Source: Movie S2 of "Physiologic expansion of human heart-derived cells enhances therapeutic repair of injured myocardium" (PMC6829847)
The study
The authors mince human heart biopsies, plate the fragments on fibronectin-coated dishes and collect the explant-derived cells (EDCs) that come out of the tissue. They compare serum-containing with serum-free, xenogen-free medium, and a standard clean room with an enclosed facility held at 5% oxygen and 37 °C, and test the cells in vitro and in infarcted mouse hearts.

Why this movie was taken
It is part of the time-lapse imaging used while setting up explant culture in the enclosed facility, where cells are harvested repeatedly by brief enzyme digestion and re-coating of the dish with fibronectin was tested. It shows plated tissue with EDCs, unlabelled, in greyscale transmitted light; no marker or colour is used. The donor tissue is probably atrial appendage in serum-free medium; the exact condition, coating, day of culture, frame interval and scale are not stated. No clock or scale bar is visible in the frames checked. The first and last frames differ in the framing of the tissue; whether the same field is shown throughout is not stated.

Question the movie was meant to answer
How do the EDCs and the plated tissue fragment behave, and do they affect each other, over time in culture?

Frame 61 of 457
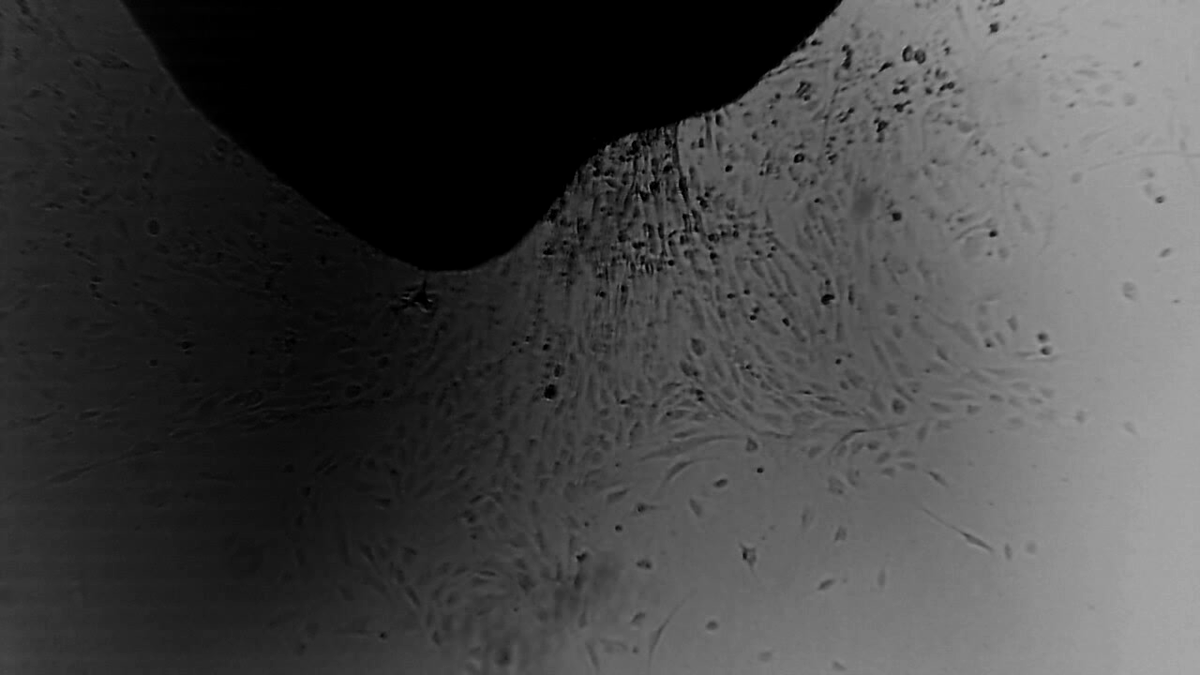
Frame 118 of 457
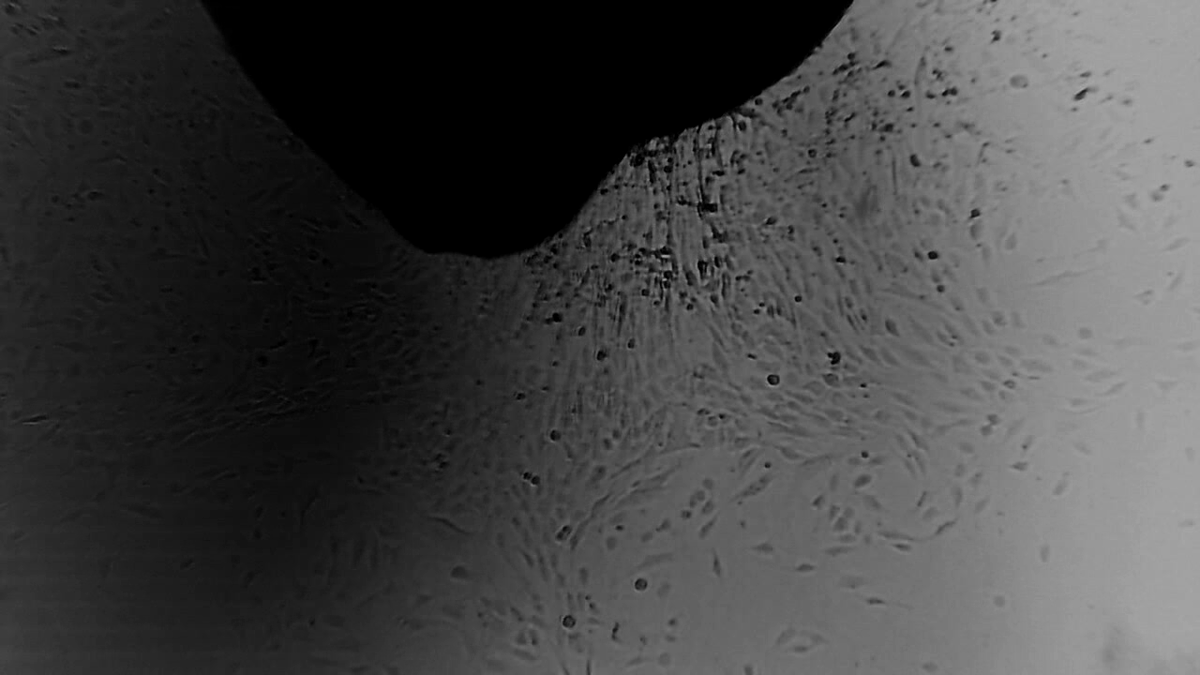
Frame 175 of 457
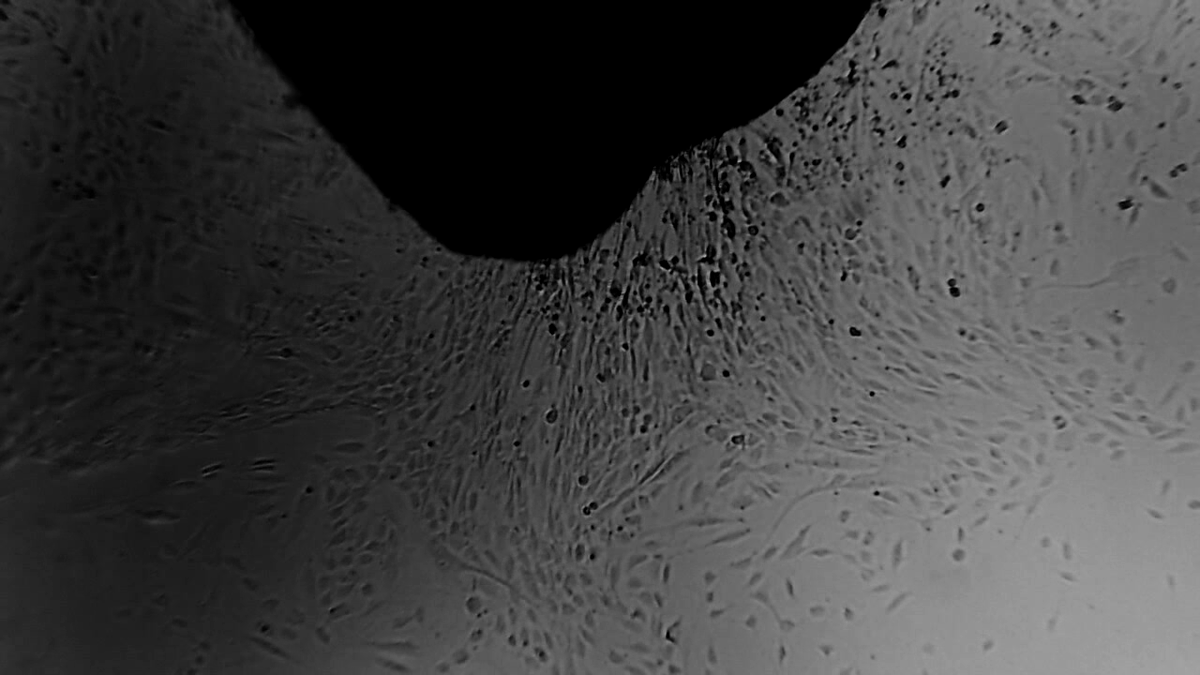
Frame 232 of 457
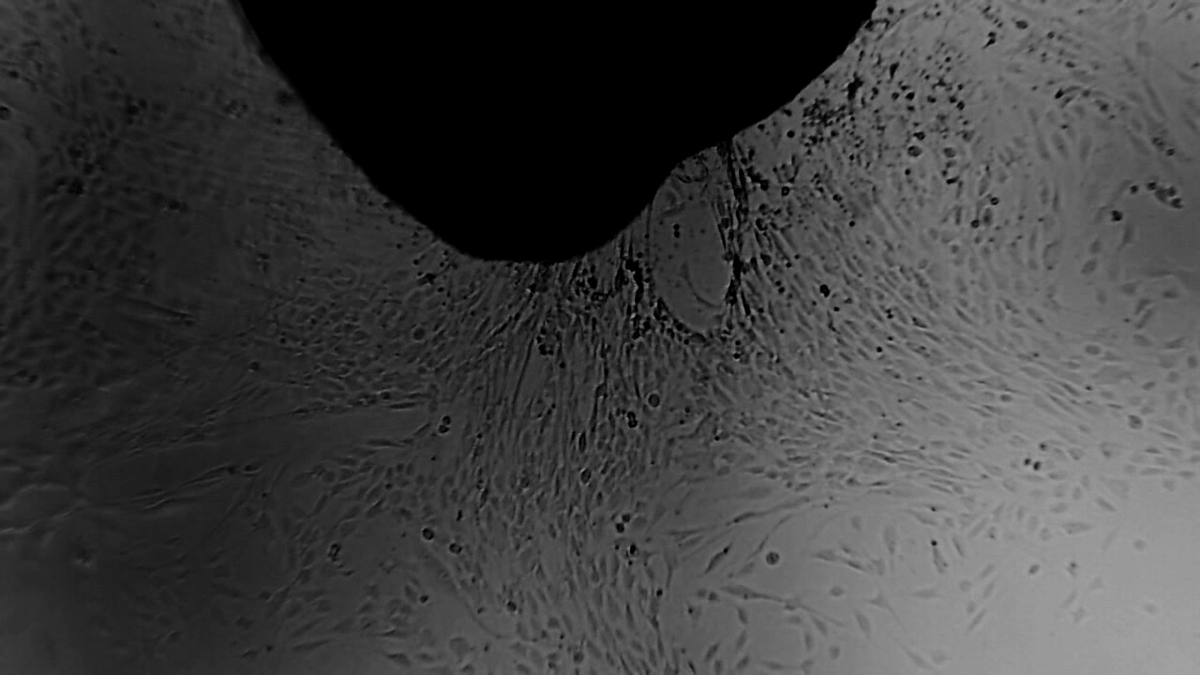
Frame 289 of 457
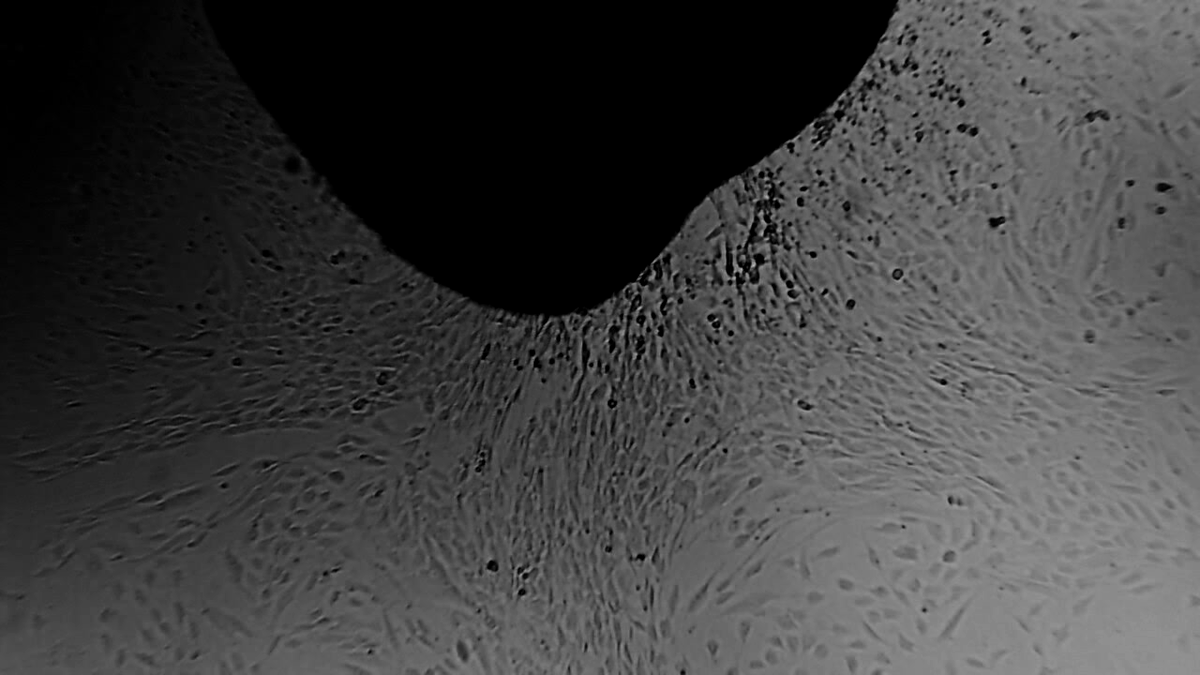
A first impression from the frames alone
A long-lived clump in the outgrowth drifts away from the tissue, returns toward it, then moves out again. What appears to be the same dark clump can be followed through most of the sampled frames. It moves away from the tissue up to about frame 118-131, and a second dark body nearby also moves outward over about 27-105. The clump then moves back toward the tissue until about frame 222, and outward again afterwards. During the return the lobe tip barely changes level, so drift of the view is a poor explanation. The return ends just as the oval clearing opens below the notch. If the clump is carried by the layer, the EDC sheet reverses its flow, with tension building before the local failure. The notes treat the layer as nearly stationary and describe only outward streaming. The reversal and its meaning are inferred, because identity between sampled frames is not certain and a single clump may crawl or be passed between cells.

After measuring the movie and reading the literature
A dark clump travels against the spreading cells
One dark speck in the cells spreading from a piece of human heart tissue moves out, back and out again, but most of the surrounding layer keeps moving outward, so the speck is probably carried by single crawling cells and does not show the layer reversing.

This movie has no labels, so whether a cell carries the clump, what kind of cell it is and whether it divides cannot be tested. What follows is a track, a flow measurement and an inference from one clump.

Human heart tissue in culture sheds cells that spread over the dish. The first reader saw a dark clump move out, return and leave again, and suggested that the cell layer reversed under tension.

The path is real for that clump and not for the other two bodies checked. It lies 189 px from a fixed notch point at the start, 274 px at frame 121, 202 px at frame 226 and 296 px at the end. One link, at frames 205-208, is doubtful, but 46 of the 72 px of return come before it. View drift is excluded.

The sheet reversal does not hold. Notch-side texture moves outward on average in nine of nine windows, and only 4-7% of 192 mapped vectors point inward during the return. A second clump moves out meanwhile, and one of 13 other body-windows moves inward. The clump moves inward in seven of 12 short blocks over frames 121-229. In six it clearly outpaces the texture, and in four the texture is not inward at all, one of these holding the doubtful jump.

Some results go the other way. In three of the seven blocks the nearby texture also moves weakly inward, and one neighbouring dot moved in 17 px. Texture near the clump is close to still for much of the return and resumes as the clearing opens. A small local stall or slight reversal therefore remains possible. Other bodies follow the texture only loosely, with a correlation of 0.43.

The better reading is a passenger on single crawling cells. The clump sits at the end of a stretched, dotted strand at frames 58-82. At 121-127 its outline about doubles as it becomes part of a round, then lobed, body, just as it turns back. That resembles a dividing carrier, but seven other turns show no such swelling, so division cannot be offered as a rule.

Movie S1 does not repeat the path. Both tracked clumps go only toward the tissue, in parallel, mostly with no visible cell, which keeps passive pulling or medium flow alive there.

The paper reports traction in this movie and nothing I found on clumps or reversal. The nearest paper opened describes fast movement of newly divided skin mesenchymal cells, and fragment uptake by stem cells is known. What is left is one clump moving against mostly outward texture: a caution that a dark clump is a poor marker of how an outgrowth layer flows.

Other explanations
1. The whole notch-side sheet reverses (the first reader's reading): about 3%. Against: mean flow is outward in 9 of 9 windows, only 4-7% of 192 vectors point inward in the three return windows, and C moves out.
2. A small patch stalls or weakly reverses and largely carries A: about 15%. For: inward texture in 3 of 7 inward blocks; texture near A falls from at least +0.7 to roughly zero over much of 127-205, then resumes at +1.5 in 208-226 as the clearing opens; D stalls; a neighbouring dot at (832,336) moves in 17 px in 151-181. Against: A is several times faster in its main inward runs; the windowed intervals include zero; the mean of mapped vectors within 60 px of (840,325) is positive (+0.71, +0.82, +1.51).
3. Two clumps joined at 205-208: about 10-15% (overlaps with the others). The inward leg before it would still stand.
4. Loose debris moved by medium or by matrix being pulled: about 10%. For: the two Movie S1 clumps move in parallel with no visible cell for most of the way. Against: A and C move in opposite directions at once.
5. View drift: excluded.
6. The carrier is a macrophage rather than an EDC: cannot be told.

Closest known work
Nearest opened: PMC10553821 (passages): embryonic skin mesenchymal cells move fast and persistently for about 3 h after division. Same: division resets movement in mesenchymal cells. Differs: labelled nuclei and many cells; carried debris and movement against a sheet are not in the passages read. Left as new: one unlabelled clump in human heart outgrowth moving out and back against mostly outward texture.
PMC9537123 (passages opened): Muse cells, MSCs and neural stem cells take up fragments of dead differentiated cells, a possible basis for the cargo; long transport is not in the passages read. PMC2745677 (one passage opened): phase-bright cells migrate over the stromal layer around cardiac explants. PMC6829847 (source, opened): traction only for this movie. PMC11390485 (not opened): abstract says many mesenchymal cells can digest nearby corpses. PMC5990758 (not opened): abstract reports backward-travelling velocity waves in monolayers.

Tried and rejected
Division as a general cause of turns: 1 of 8 turns matches. Long automatic tracks were few, with mixed directions, some from short-lived rounding cells; a stricter short-window version gave 26 body-windows. The automatic track of A took the wrong body at 211-220 and was re-seeded at 208. The smudge failed as a dish mark. Whole-pixel flow suggested inward motion at A in 127-145 and 163-187; sub-pixel bootstraps did not separate it from zero, though three short blocks are again inward. The footprint measure is useless after about frame 420, when it jumps above 500 px. The link to the oval clearing is only a coincidence in time.

